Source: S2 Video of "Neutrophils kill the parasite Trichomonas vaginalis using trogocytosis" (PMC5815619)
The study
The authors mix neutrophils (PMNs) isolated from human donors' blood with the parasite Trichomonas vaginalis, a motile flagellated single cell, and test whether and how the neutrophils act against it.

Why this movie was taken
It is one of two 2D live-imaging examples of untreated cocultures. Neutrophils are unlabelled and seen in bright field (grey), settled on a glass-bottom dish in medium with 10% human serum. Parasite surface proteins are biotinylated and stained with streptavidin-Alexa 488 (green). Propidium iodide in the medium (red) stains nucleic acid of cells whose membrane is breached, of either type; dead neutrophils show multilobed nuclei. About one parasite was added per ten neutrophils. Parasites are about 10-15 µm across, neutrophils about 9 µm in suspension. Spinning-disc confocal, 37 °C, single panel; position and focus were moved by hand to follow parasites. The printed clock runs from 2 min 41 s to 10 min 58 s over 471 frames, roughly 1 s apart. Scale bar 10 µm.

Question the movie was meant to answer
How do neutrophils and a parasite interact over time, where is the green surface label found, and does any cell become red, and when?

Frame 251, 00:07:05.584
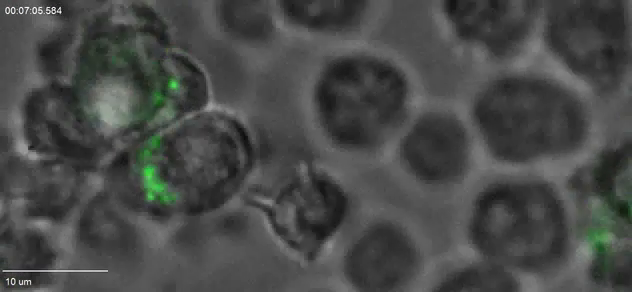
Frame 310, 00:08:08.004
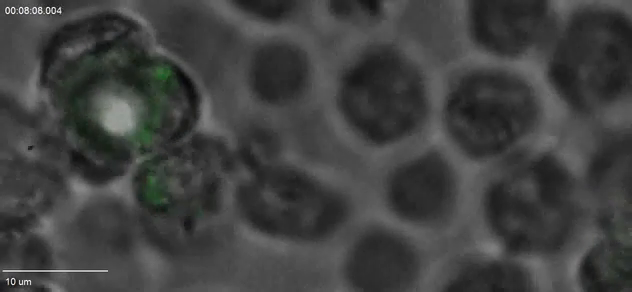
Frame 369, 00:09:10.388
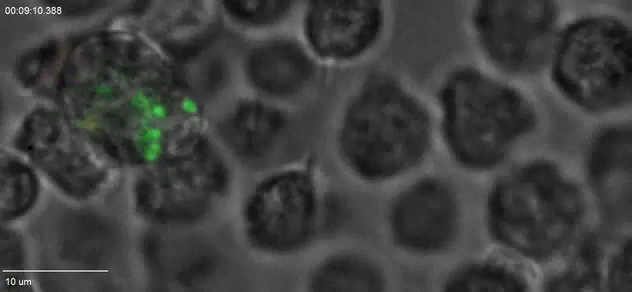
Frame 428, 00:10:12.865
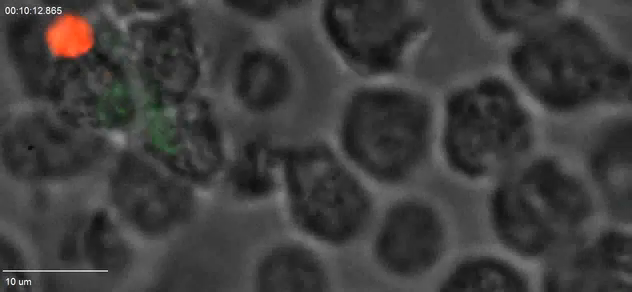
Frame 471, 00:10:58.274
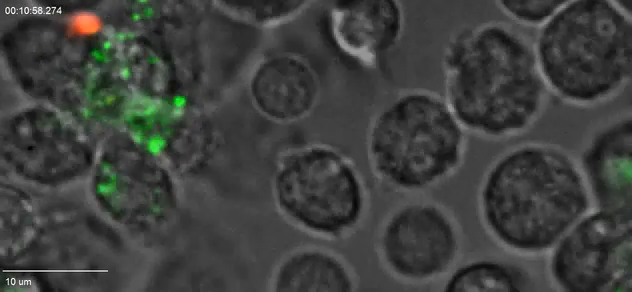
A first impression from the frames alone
The dead nucleus separates from the surface label within about 15 s and then stays apart. Seen: at 8:50 the stained nucleus (about 4 µm, unlobed) overlaps the cluster, roughly 4 µm from the centre of the label. By 9:04 the distance is roughly 8 µm, and it stays at about 7-9 µm to 10:58 (my estimates from the scale bar). No obvious label surrounds the nucleus at 9:32 or 10:12. Inference: if this is the parasite's nucleus, the parasite did not simply become leaky. Its nucleus was squeezed or pulled out as an intact body, or one neutrophil took the nucleus while others kept the membrane. A rounded nucleus from a dying neutrophil is the main alternative. The notes mention the shift but not the lasting separation of nucleus from surface protein, which permeabilization alone would not require.

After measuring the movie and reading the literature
Dead parasite's likely nucleus parts from surface label
In one filmed killing of a Trichomonas parasite by neutrophils, a compact DNA-stained body, probably but not provably the parasite's nucleus, ended up about 10 micrometres from the centre of the parasite's labelled surface material within about a minute and a half.

What cannot be tested comes first: there is no parasite nuclear marker, no neutrophil marker and no z-stack at a death in the released movies. So the identity of the red body and the cause of its movement are inferred.

In S2, a parasite held by neutrophils has lost much of its surface label when a propidium iodide-positive body appears in the cluster at about 8:42, with green on both sides in frame 342. The first reader's jump from 4 to 8 um compares different focal planes. Limited to frames in which the red body is sharp, and at three thresholds, the distance to the label's centroid is 3.6 um at 8:48, about 6.5 um at 9:02, 8.6 um around 9:33 and about 10 um from 10:15 on. Background cells barely shift during the first step. So there is a real parting, in 1 of 1 deaths in this movie, but gradual over about 90 s.

Several measurements go against the strong reading. The gap to the nearest label grows to about 5 um and then falls back to 3-4 um. Green was already on one side only at 8:47. In S1, the only other death, red starts inside the green outline and is displaced by up to 4.8 um, but returns to about 1 um during refocusing before ending at 3.2-3.7 um, with green still beside it. S1 therefore supports a parasite nucleus and shows displacement, but is a partial repeat. S3 contains no death.

The body has one peak in 6 of 6 unsaturated frames, unlike the multilobed nuclei the authors describe for dead neutrophils. A rounded dying-neutrophil nucleus is still possible, and another PI-positive body was in the neighbourhood at 4:19. The body ends at the border of, or over, an unlabelled cell; whether it was ingested is unresolved.

My preferred account is a parasite nucleus displaced while a breached, already stripped corpse is pulled or rolled apart. An equally ordinary variant is that the label moved away with neutrophils. Separate expulsion and capture of the nucleus is not required.

The paper uses red only as a death mark. Its Fig 4A shows a red body with almost no green at 9:57 without comment. Fragmentation of trichomonads by swarming neutrophils goes back to Rein et al. 1980, as reviewed in PMC7536067. What is left is a measured nucleus-to-label distance for one death: a modest detail of a known process.

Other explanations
(1) Rounded nucleus of a dying neutrophil in the cluster, 0.22. For: one-sided label from the start, no label on its far side later, final position at the border of or over an unlabelled cell. Against: one peak, no lobes, though a rounded dying-neutrophil nucleus can be unlobed; first seen among label. (2) Nucleus still in the corpse, seen offset because label was stripped before death, label was redistributed among neutrophils, or the cluster rotated and focus changed, 0.16. For: red lies in a plane where label is weak, the near gap shrinks again late, label moved into neutrophils before death. Against: centroid distance grows among frames all focused on red, at three thresholds. This needs no nuclear expulsion. (3) Channel misregistration or stage motion as the main cause, below 0.02: offset persists while the field is still and background moved about 4 px. (4) NET-like DNA, very unlikely: compact body.

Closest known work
Nearest: PMC5815619 (opened), the same movie; Fig 4A displays a nearly label-free red body but the passages read say nothing of the nucleus's later position. PMC7536067 (opened, passages): states that Rein et al. 1980, titled 'killing by disruption and fragmentation', saw several neutrophils swarm one trichomonad and ingest fragments; dead intact trichomonads are phagocytosed whole. Same dismemberment; nuclear fate not found. Rein 1980 itself was not opened. PMC10998815 (opened, passages): bovine neutrophils and T. foetus, fixed images of membrane fragments, few intact parasites at 15 min; no parasite-nucleus tracking found. PMC12345268 (opened, passages): strains, bites and membrane repair; none found. PMC13304635 (opened, passages): neutrophil aggregates in smears; none found. Left as new: only a measured nucleus-to-label distance in one death.

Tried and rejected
A centroid track over all frames was rejected because focus decides which label is seen. I had set aside red at frame 94 as stage-motion smear; on viewing, it is a cut-off PI-positive body at the left edge in one frame, cell type unknown. Small red flecks at frames 73-85 and 206-208 were not pursued. Frame 370 red at (89,126) is a small yellowish spot, not the nucleus. Red size changes are not interpreted because of focus, saturation and the masked clock, which also clips the red body in late frames and may bias its position by some pixels. Searches for expelled or ingested nuclei found no direct precedent, limited to open titles and abstracts.

